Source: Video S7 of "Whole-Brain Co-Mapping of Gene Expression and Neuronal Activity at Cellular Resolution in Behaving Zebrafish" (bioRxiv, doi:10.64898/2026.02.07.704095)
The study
The authors record neuronal activity across the brain of 6-day-old larval zebrafish, paralysed and held in agarose while shown visual stimuli, then map gene expression in the same brains and match the two cell by cell.

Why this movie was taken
It illustrates a processing step, SegmentNMF, a non-negative matrix factorization started from segmented nuclei and used to extract one activity trace per cell. Neurons carry nuclear GCaMP7f (brighter when calcium rises), imaged by light-sheet at about 2 volumes per second. After a title card there are four panels: raw time series (top left), NMF reconstruction (top right), and the ΔF/F (fractional fluorescence change) of each below. Boxed insets enlarge one region. Top panels are grey, 0 to 50; bottom panels run from blue (-7) to red (+7). These bars show values, not length. A clock in seconds is at bottom left. Which fish, depth and stimulus are shown is not stated.

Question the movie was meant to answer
How do the raw and reconstructed recordings compare, in the images and in ΔF/F, over time and across the tissue?

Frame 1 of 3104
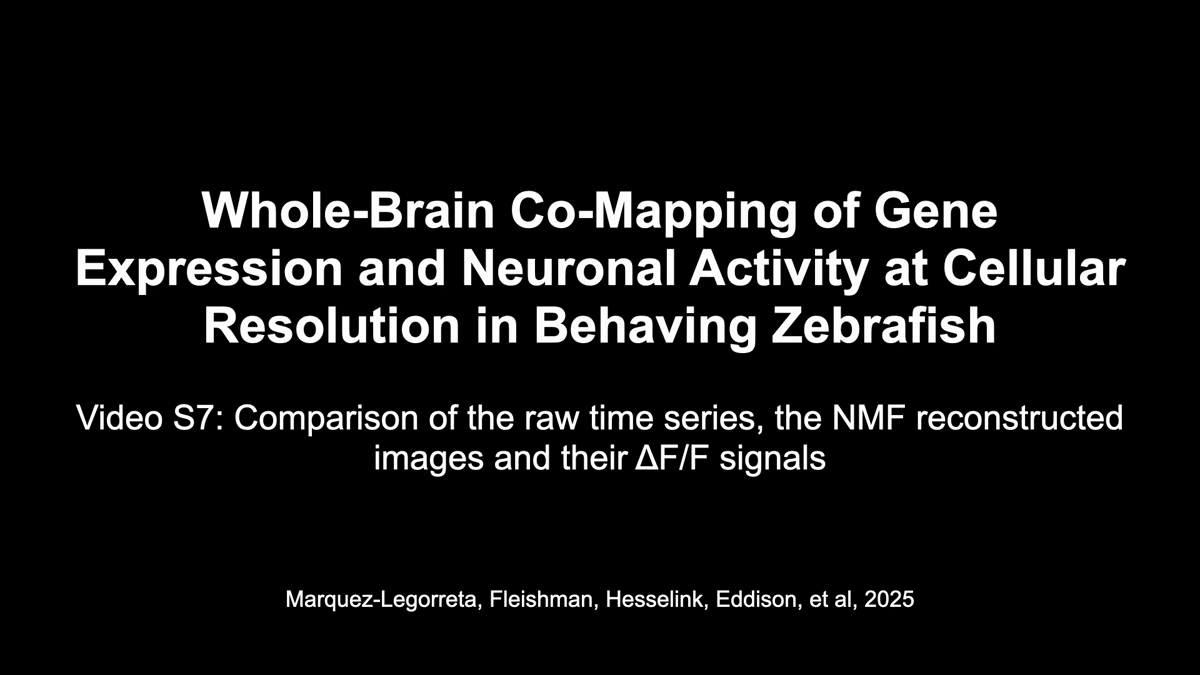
The system is the brain of a 6-day-old larval zebrafish, small and transparent enough for a light sheet to reach individual neurons across it. When a neuron fires, voltage-gated channels admit calcium, and some of that rise spreads into the nucleus. There it binds GCaMP7f, whose calmodulin domain changes shape and makes the fluorophore brighter. Because the sensor sits in the nucleus, each neuron should appear as a compact spot separable from its neighbours, and axons and dendrites should add little signal. The cost is speed: in other work nuclear calcium rises and decays more slowly than cytosolic calcium, so at about two volumes per second the recording follows bouts of firing over seconds, and single spikes are not resolved. Paralysis removes swimming movements, but visual and motor circuits can still be active.

The experiment tests whether one spatial footprint and one time trace per segmented nucleus can account for the raw fluorescence. If so, ΔF/F should rise in the same cells at the same moments in both versions, while fluctuations not shared across a nucleus, such as photon noise, should shrink.

This opening frame is only the title card, so it shows no tissue and the neurons' starting activity is still unknown.

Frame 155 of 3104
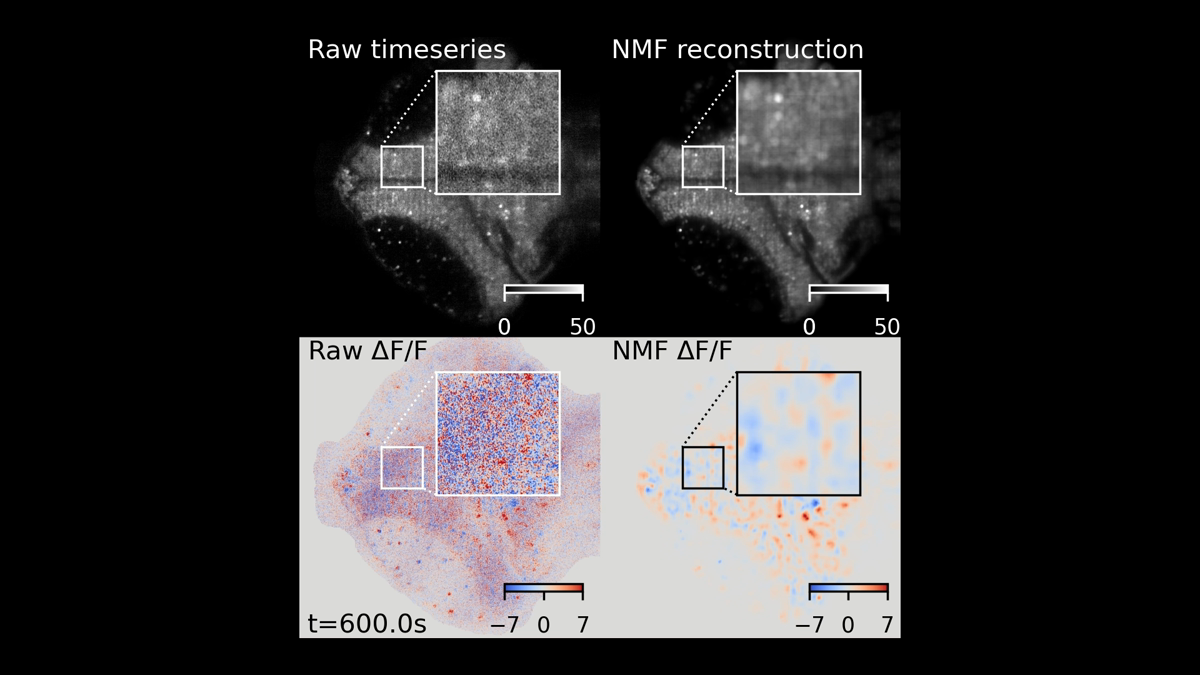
The brain is now visible, 600 s into the recording, and its neurons sit in mixed calcium states rather than rising together. In the reconstruction, nucleus-sized patches above and below baseline are interspersed, with the strongest rises in a few cells behind the eye, close to a neighbour well below baseline. Such contrast between neighbours suggests locally different firing histories. Zero lies close to each location's own average over the recording shown, so a negative value means a neuron is quieter than its average, not that it is inhibited; for a cell that fires in bursts, it is the ordinary resting state. Residual noise could explain the faint patches.

The same nuclei and dark midline appear in both fluorescence images, so the reconstruction keeps the anatomy. In raw ΔF/F, pixel noise buries the enlarged cells. In the reconstruction, pooling over each footprint leaves smooth patches, though packed nuclei do not separate cleanly. The scale is neither a plain fraction nor a percentage: one unit matches about one unit of fluorescence in dim and bright tissue alike, so the limit of 7 is roughly a third of typical tissue brightness. One time point cannot show onset or link to a stimulus.

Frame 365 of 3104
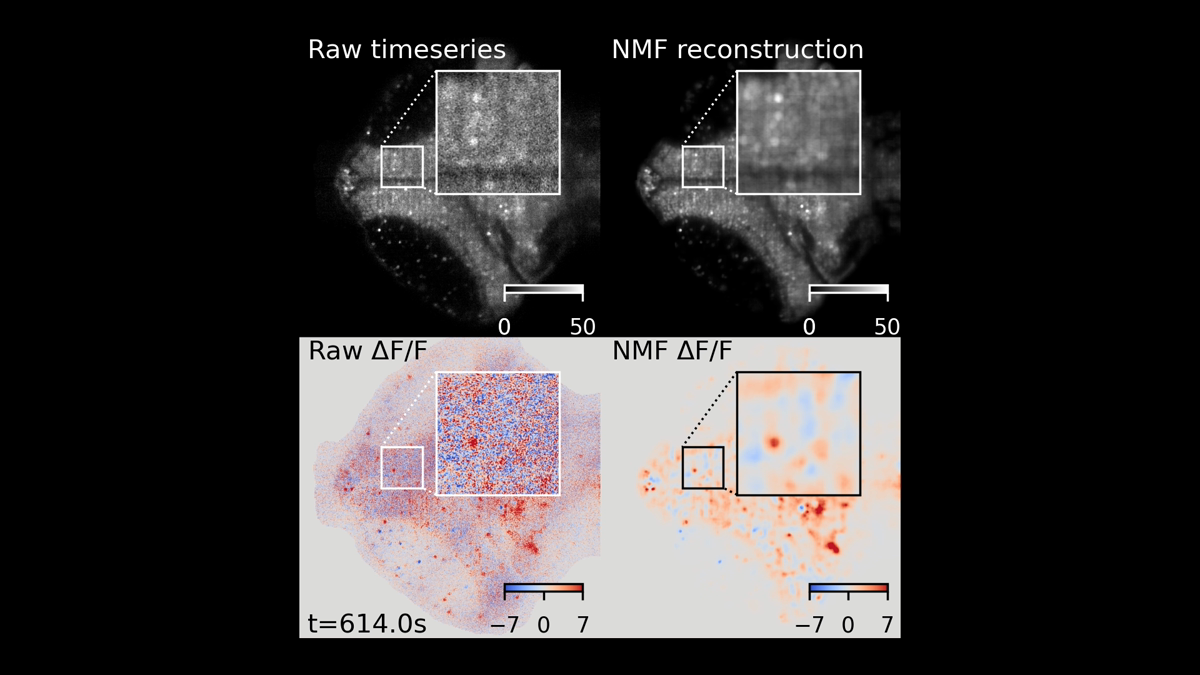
Small groups of neurons become strongly active by 614 s while most of the brain changes only modestly. Behind the eye, the group that was already elevated grows and a second, compact patch appears farther from the midline, having been weak at 608.5 s. Firing there has probably raised nuclear calcium within about 5.5 s, perhaps through shared input, although packed nuclei could make one cell's signal look like several.

Two enlarged cells follow different courses. One rises at 602.5-603 s, falls back to a weak level, then rises again to a stronger peak at 612.5-614 s, which suggests repeated bouts of firing. The other, closer to the midline, is elevated from 603 s and weakens by 612 s, so the two are not driven together. At the front of the brain, a few other cells also rise from 608 s.

These rises stand out at matching places in raw ΔF/F, so the reconstruction is not inventing them. The faint positive shift across much of the tissue is less certain: it could be shared drive or a small brightness change. No stimulus timing is shown, so the trigger is unknown.

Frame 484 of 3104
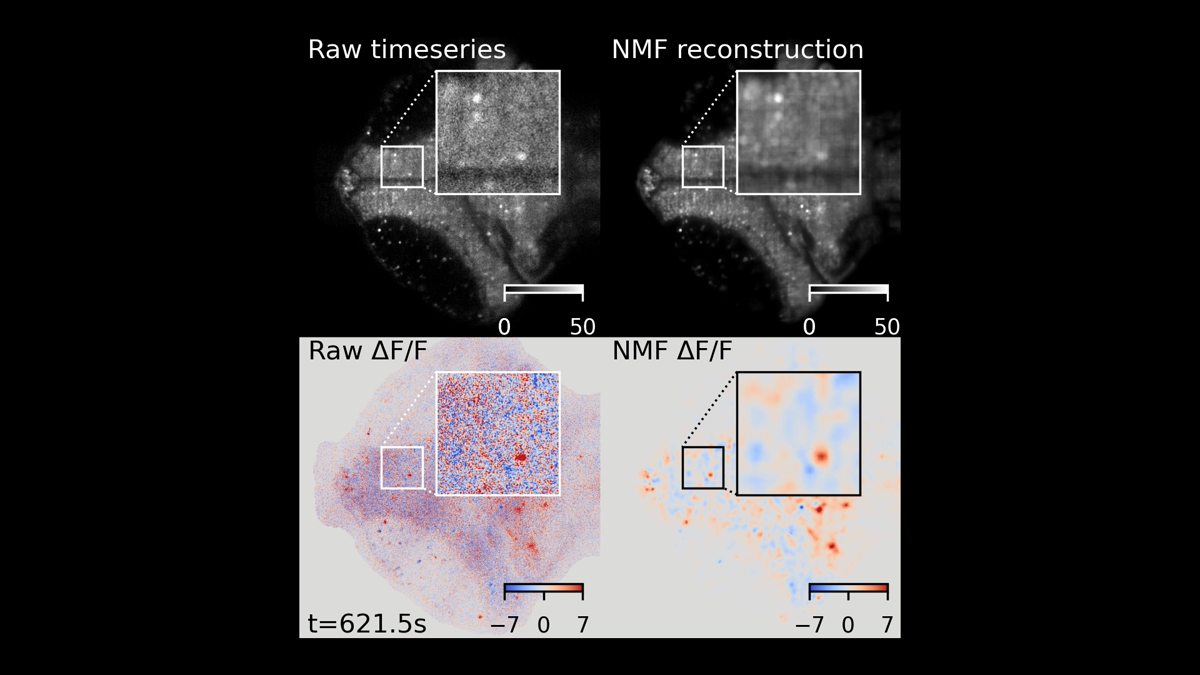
Activity alternates between two neurons in the enlarged region while the wider brain quiets. The cell that was strong at 614 s weakens by 614.5 s and is no longer distinct at 616.5 s, as expected if firing stops and calcium is pumped out of the cytosol, drawing down the nucleus. The second neuron, closer to the midline and already active near 603 s, strengthens again between 616.5 and 619 s and is still strong at 622 s, probably with sustained firing or slow nuclear clearance. The sequence alone does not show that one drives the other.

Behind the eye, the active group shrinks to a few compact foci, and a neighbour remains well below baseline, so these cells differ in how long they stay active.

Both ΔF/F versions show the two switches, and both show the faint tissue-wide elevation fading. That reversal argues against steady drift, but shared drive and fluctuating illumination remain possible: the reconstruction suppresses pixel noise without removing changes common to many cells.

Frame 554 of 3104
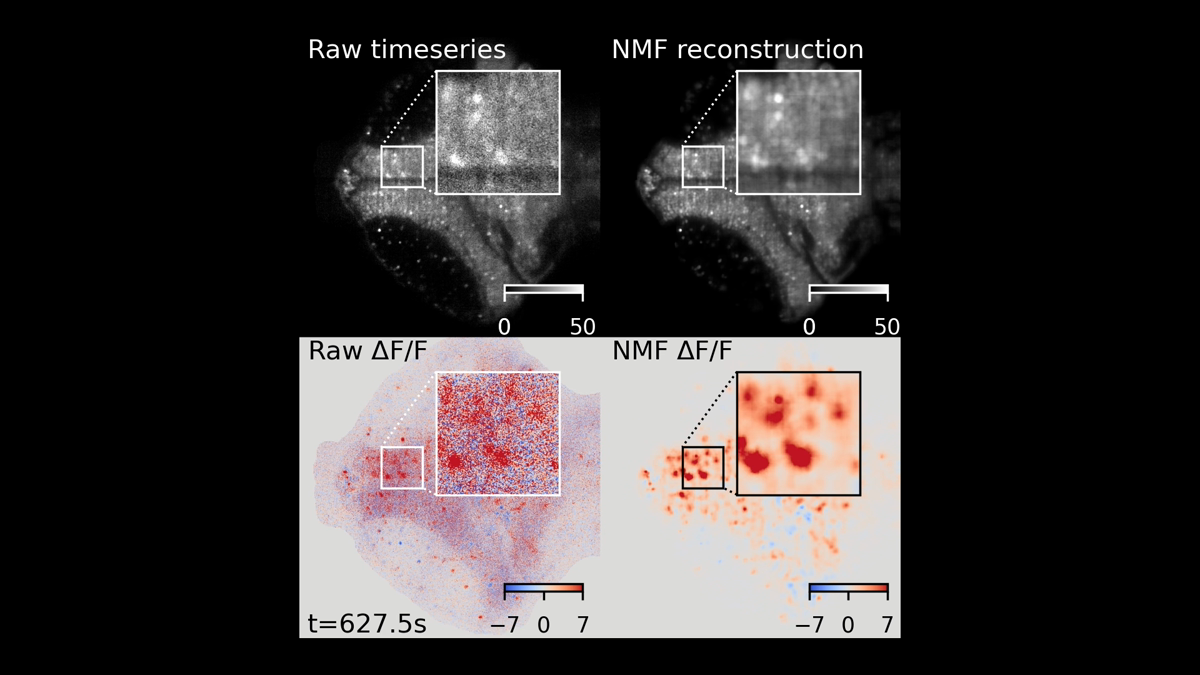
A group of forebrain neurons on one side of the midline becomes active in two steps, replacing the one-cell-at-a-time activity seen earlier. Between 622 and 622.5 s, several separate cells and the tissue around them rise weakly together, while the neuron strong at 621.5 s is still active; it fades by 625 s. The main step falls between 626.5 and 627 s: nuclei that were near baseline become strong within a single half-second sample, most strongly in two patches beside the midline, and by 627.5 s more cells farther from the midline have joined. So abrupt an onset, through a slow nuclear sensor, suggests intense and nearly synchronous firing from shared synaptic input or recurrent excitation, though half-second sampling cannot show which cell led.

Meanwhile the foci behind the eye weaken, so a brain-wide brightness change cannot explain this burst. The response across the midline is much weaker, suggesting lateralised recruitment, or a tilted plane sampling different cells.

Both raw panels show the two midline patches. In reconstructed ΔF/F they saturate the scale and their nuclei merge, but the fluorescence panels do not clip on average over each nucleus: there the patch nearer the forebrain tip has nearly doubled, and the reconstruction retains most of that rise.

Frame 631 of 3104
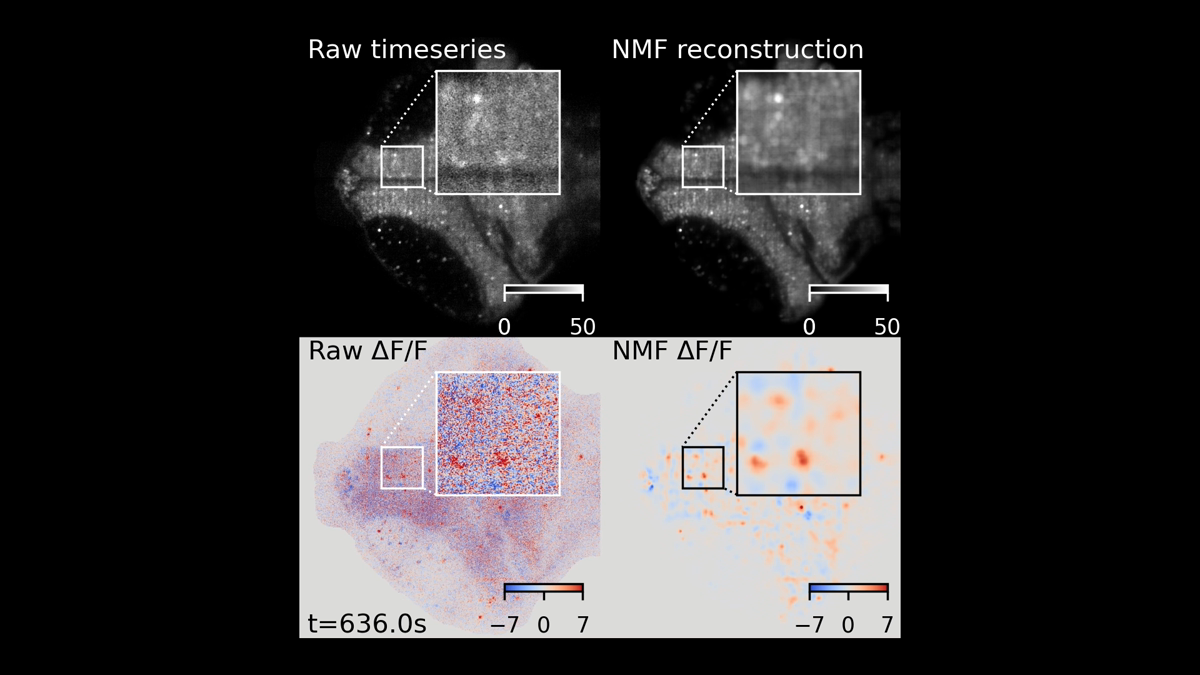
The forebrain burst ends over several seconds, and its neurons do not recover together. Following the displayed clock, recruitment stays broad through 629.5 s. Cells farther from the midline then fade, so by 632.5 s mainly the two midline patches stand out. These weaken through 634 s but remain above baseline at 636 s. In reconstructed fluorescence, which is not clipped like ΔF/F, the patch nearer the forebrain tip falls to half its peak in about 3.5 s and the other in about 4-5 s. A related nuclear sensor took about 2 s to fall by half after short spike trains in cultured neurons (PMC4244806), so these times fit firing that stops soon after the peak, followed by slow clearance from the nuclei; the longer tail may include some continued firing.

Each patch narrows to a compact core, suggesting that one or a few neurons dominated it. Cells at the forebrain tip fall from above to below baseline, through reduced firing, inhibition or fading of the common brightness change.

Raw ΔF/F retains the same two foci amid noise, supporting the reconstructed decay. Another enlarged nucleus stays bright in raw fluorescence but has only weak ΔF/F, so brightness alone does not report current activity.

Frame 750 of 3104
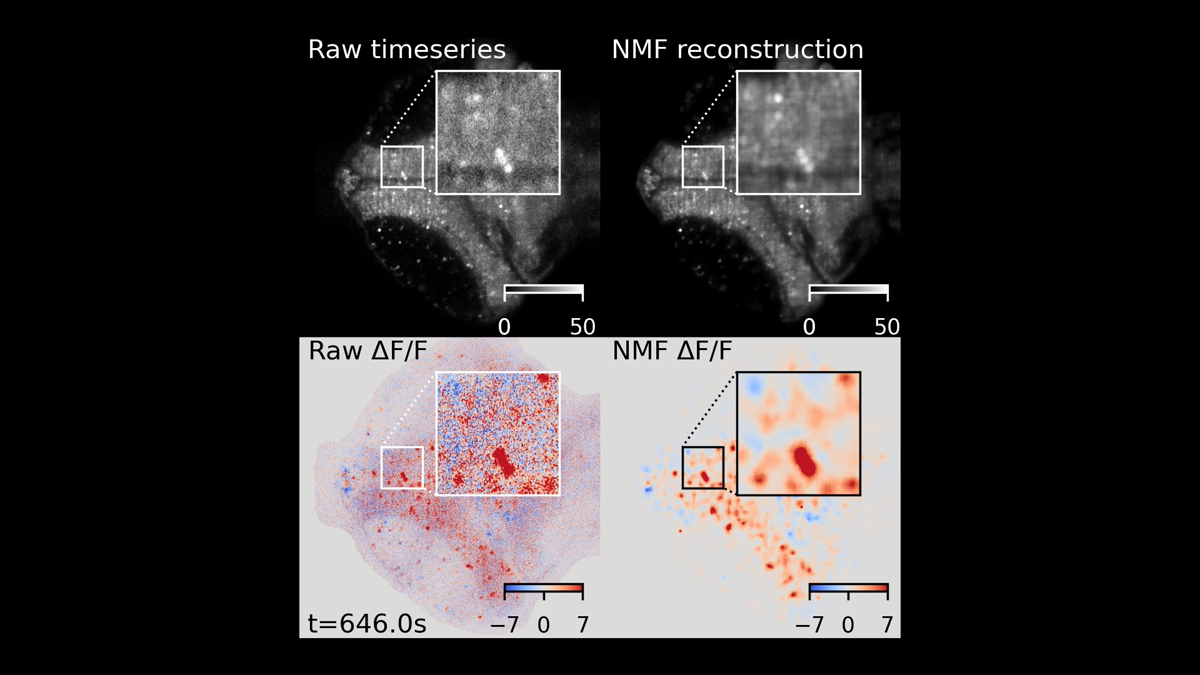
A second, wider wave of activity recruits neurons from the forebrain midline to the brain behind the eye. The earlier burst finishes first: one midline patch is gone by 638.5 s and the other is weak by 641 s. At 643 s the surviving site rises again, together with cells behind the eye and far from the midline, while the patch nearer the forebrain tip, a main member of the first burst, stays near baseline. By 646 s many more nuclei are strongly active along the band between them. Near-simultaneous onset at distant sites suggests shared drive, sensory or internal, rather than local spread. Cells at the forebrain tip stay below baseline and those farther back remain mixed, so this is not uniform brightening.

Raw fluorescence resolves the active midline site into at least two touching nuclei, now clearly brighter than at 636 s, supporting the earlier suspicion that such patches contain several neurons. The reconstruction keeps the pair but looks blurrier. Both ΔF/F versions saturate there, yet averaged over each nucleus the fluorescence rise is kept to within about 15 to 20%, so peak size is largely preserved in this wave.

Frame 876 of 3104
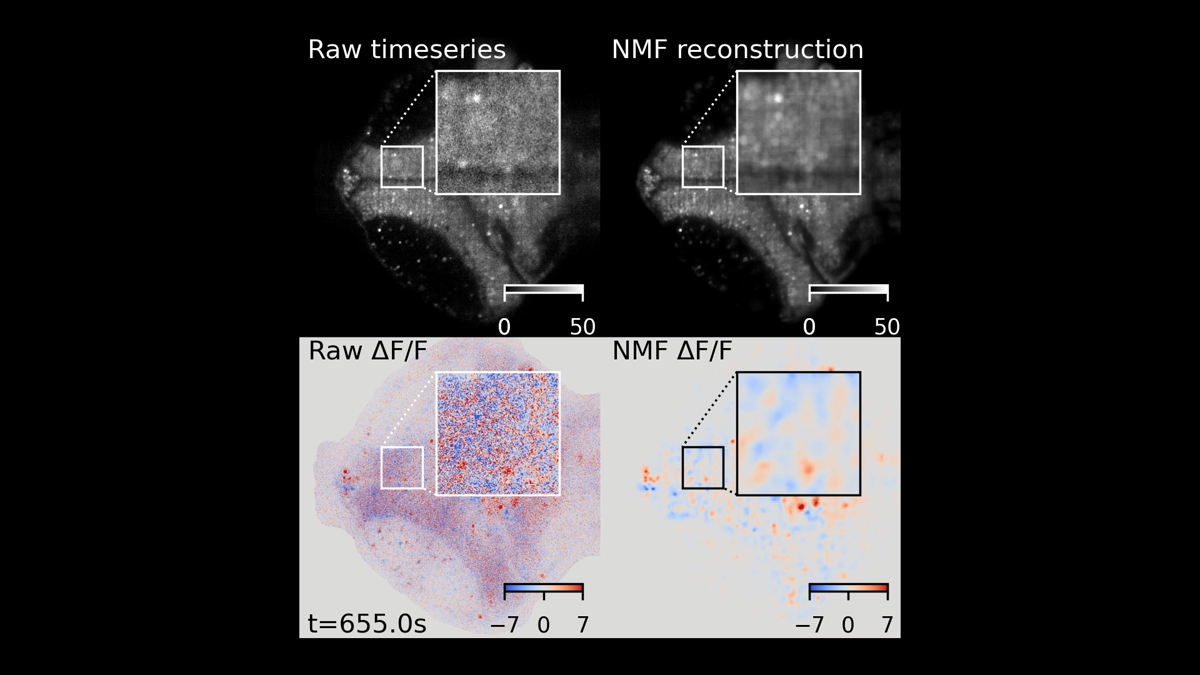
The wider wave subsides, and strong activity returns to small groups of neurons. Following the displayed clock, most cells along the band to behind the eye weaken between 646 and 648.5 s, while the touching midline nuclei stay elevated through 650.5 s and are only weakly so by 653 s. The shared drive has probably ended; the pair may stay above baseline later because its response was larger, or because it fired longer.

By 655 s those nuclei no longer stand out in raw fluorescence, whereas another enlarged nucleus remains bright. The pair's earlier brightness was therefore mostly a calcium response: at the peak its nuclei were roughly 60 to 80% above their quiet brightness, far beyond what the ΔF/F scale can display.

Meanwhile, several cells at the forebrain tip rise above baseline by 653 s, and a few beside the midline farther back are strongly active at 655 s. Release from inhibition or separate input could explain these rises. Both appear in raw ΔF/F, while the reconstruction leaves little elsewhere but weak, mixed fluctuations, so it follows local onsets as well as the collective decline.

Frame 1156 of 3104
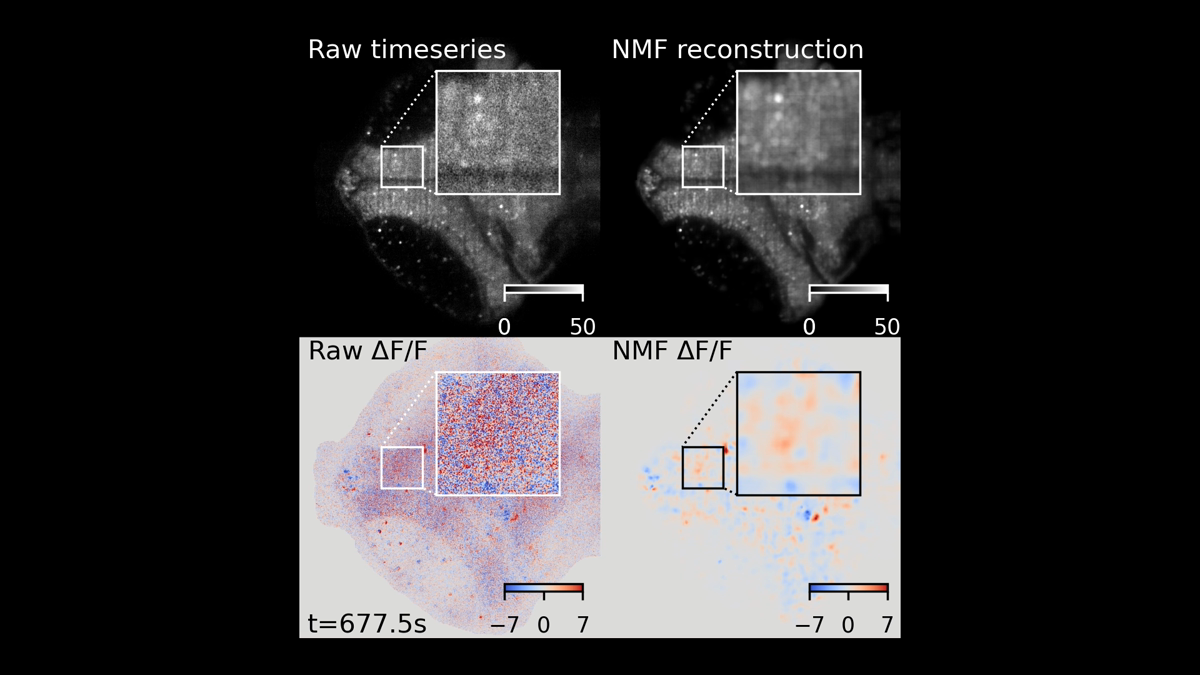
A third collective wave recruits the forebrain and the brain behind the eye, then ends sooner than the last. The enlarged neurons are mostly near or below baseline at 659 s, then rise abruptly at 662 s, most strongly at the midline site nearer the forebrain tip. That site fired in the first burst but sat out the second, whereas the touching pair that dominated the second responds more weakly. Cells at the forebrain tip, left out of the second wave, now join, so membership varies. By 668 s only remnants persist.

The three collective events peak near 628, 645.5 and 663.5 s. Averaged traces elsewhere in this study (Video S8) mark stimuli about 17 s apart, so this 17.5-18 s spacing probably reflects successive visual stimuli, with different ones recruiting different cells, though this movie shows no stimulus and an internal rhythm is not excluded.

By 677.5 s the tip cells are below baseline and the enlarged region is weakly elevated, with one strong cell at its rear edge. Farther back, a high and a low patch adjoin; the tissue shows no measurable in-plane shift, so opposite activity in neighbours is likelier than a moving nucleus. Both ΔF/F versions show the wave, while the reconstruction makes the weak elevation easier to see.

